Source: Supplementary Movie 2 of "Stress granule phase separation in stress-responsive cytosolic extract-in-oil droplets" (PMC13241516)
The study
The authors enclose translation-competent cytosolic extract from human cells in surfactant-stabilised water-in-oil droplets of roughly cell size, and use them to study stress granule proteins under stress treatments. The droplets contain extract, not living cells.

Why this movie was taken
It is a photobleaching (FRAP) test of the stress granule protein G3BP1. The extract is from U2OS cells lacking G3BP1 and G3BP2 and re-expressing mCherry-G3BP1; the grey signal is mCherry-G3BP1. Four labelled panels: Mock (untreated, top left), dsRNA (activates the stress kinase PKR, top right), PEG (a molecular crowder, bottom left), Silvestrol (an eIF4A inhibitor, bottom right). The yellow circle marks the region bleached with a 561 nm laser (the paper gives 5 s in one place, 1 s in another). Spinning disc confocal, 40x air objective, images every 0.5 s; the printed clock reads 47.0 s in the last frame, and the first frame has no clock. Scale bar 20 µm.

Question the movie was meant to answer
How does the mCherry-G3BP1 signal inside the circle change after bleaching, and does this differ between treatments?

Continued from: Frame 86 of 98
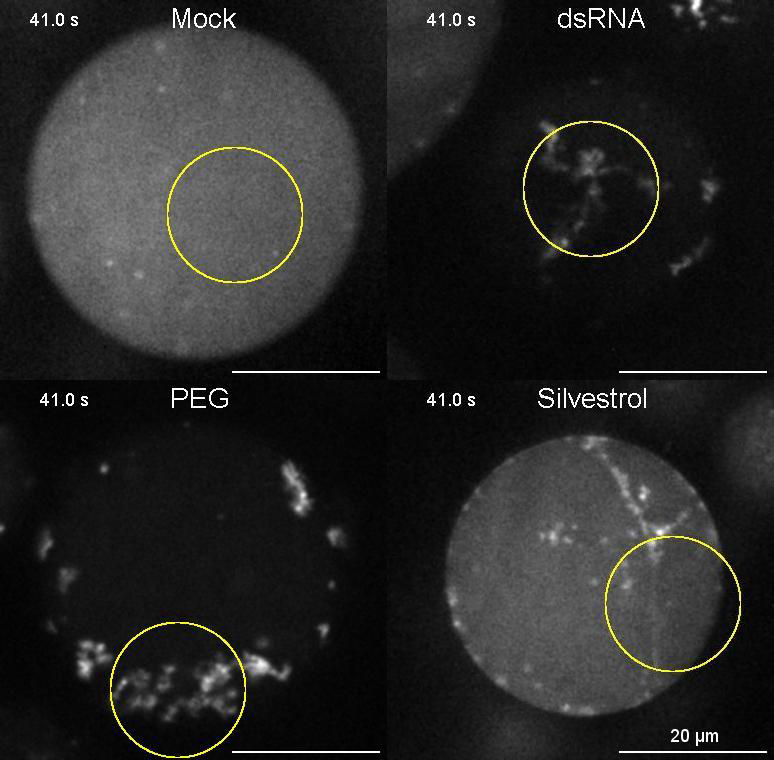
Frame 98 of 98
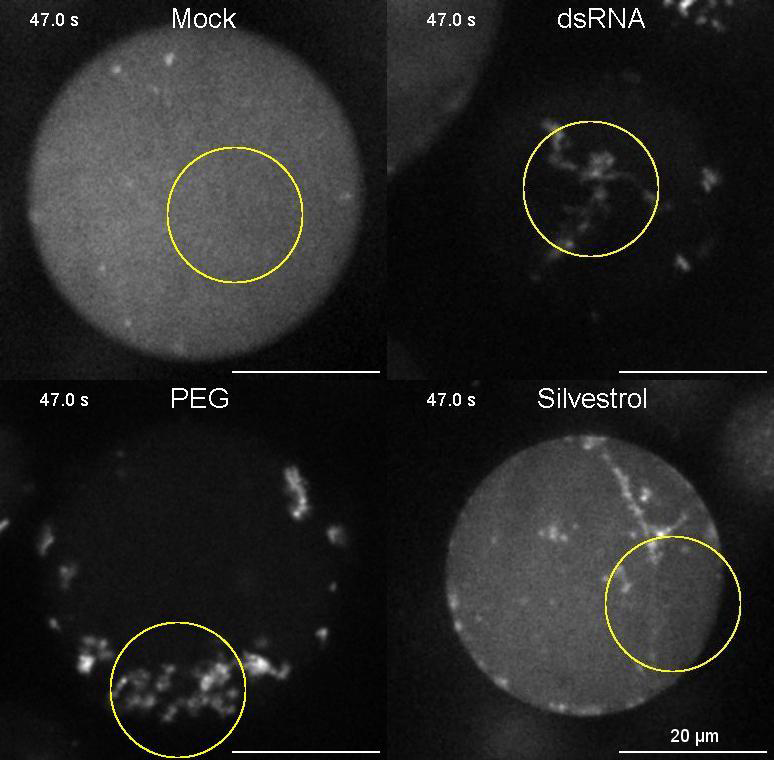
The system ends near a steady state in which G3BP1 is still partitioned as before bleaching: dispersed in Mock, clustered in dsRNA and PEG, and both in Silvestrol. Over these last 6 s, the bleached dsRNA and PEG branches show no clear further gain. PEG's remain dimmer than their unbleached neighbours, while the dsRNA skeleton now roughly matches the faded rim cluster. In both droplets the circle again holds nearly its original share of the in-focus signal (about 0.46 against 0.50 for dsRNA, 0.28 against 0.33 for PEG). Much of the shortfall is therefore probably fluorescence lost to the sealed droplet, although the brightest clusters exceed the display range, so tightly held protein cannot be excluded.

Silvestrol's thin line persists without brightening, so rebinding there looks limited in extent.

The remaining changes are mostly motion. In dsRNA, an arm of the skeleton comes into view as a continuous curve, while part of the outer chain fades, probably through tilting in and out of focus. In PEG, an unbleached cluster beside the circle brightens again at its lower end as its shape changes, more like turning than new assembly. Mock's foci still wander through fluid extract.

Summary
G3BP1 binds RNA and can build a condensed network. In these sealed extract droplets it was mostly dispersed in Mock, concentrated in branched clusters with dsRNA and PEG, and split between a dispersed pool and a beaded string with Silvestrol. Bleaching darkened the fluorophore but presumably left the protein in place. In Mock, free G3BP1 spread while it was being bleached, leaving a soft shadow; the circle was still little more than half as bright as the far side at 1.5 s and was nearly even by 8.5 s. The dsRNA and PEG clusters were cut near the circle's edge. Their branches were visibly returning by 1.5 s, reached half of their eventual rise at about 5 s (dsRNA) and 6.5 s (PEG), and rose little after about 13 s and 18 s. They reappeared in nearly their original pattern, so G3BP1 probably exchanges through the soluble pool onto a persistent framework. Silvestrol's dispersed pool refilled within seconds. Its string returned with it, but only as a thin line with at most about an eighth of its former excess over the pool, and it barely changed afterwards. Each droplet's G3BP1 supply is fixed, so bleaching lowers the level that recovery can reach.

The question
The signal falls in every circle and then recovers differently. Mock fills rapidly and, allowing for the fluorescence lost from the whole droplet, almost completely (frames 4 to 21). dsRNA and PEG condensates recover over several seconds but stay well below their starting brightness (frames 5, 21, 60 and 98), to at most about a quarter and two fifths of it. Much of that gap is lost fluorescence, because bleaching removed about a third of the in-focus signal of the Mock droplet, half in PEG and two thirds in dsRNA. Silvestrol's dispersed pool recovers quickly, whereas its string barely does (frames 5 and 98). The movie therefore answers the question partly: the contrasts between droplets are clear, but each treatment is represented by one droplet, with different geometry and bleached share, and the brightest clusters exceed the display range. Mock recovery mostly reports diffusion, whereas the clusters also report binding. A ranking of dsRNA against PEG, or a true immobile fraction, needs corrected intensity curves from many droplets.

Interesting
Silvestrol's string recovers least although it has a bright soluble supply around it, and what returns does so within seconds. That points to two populations, a small quick one and a large slow one. Clamped eIF4A might create RNA–protein sites that hold G3BP1 tightly; in cells, stress granules have been described as stable cores in a less concentrated shell (PMC5014549). I am moderately confident: the neighbouring unbleached string stays in focus and the faint line keeps its place, but the bleached part could have tilted partly away. Bleaching short string segments in z-stacks, with a second scaffold label, would test this.

The dsRNA and PEG networks keep their branches without rounding while their G3BP1 exchanges. RNA or another component may form a slower skeleton. Recovery within seconds was also reported for stress granules rebuilt in cell lysate, and was slower for purified G3BP1 condensed with PEG (PMC13658236), so other extract components may help exchange here. I am confident in the persistence, less so in its cause. RNase, labelled RNA and FRAP of other components would test it.

Unbleached clusters also dim, by more than the slow imaging loss in neighbouring droplets: the distant PEG cluster falls gradually by about half, and the dsRNA rim cluster fades in short bursts after about 25 s. The rim cluster is an unlikely source for its bleached neighbours, which had stopped brightening by then, so tilt out of focus is the simpler reading. The gradual PEG loss could include exchange of bright for bleached G3BP1. My confidence is low, because focus and drift also matter. Unbleached control droplets, or repeated bleaching of one region while watching the others, would separate these.

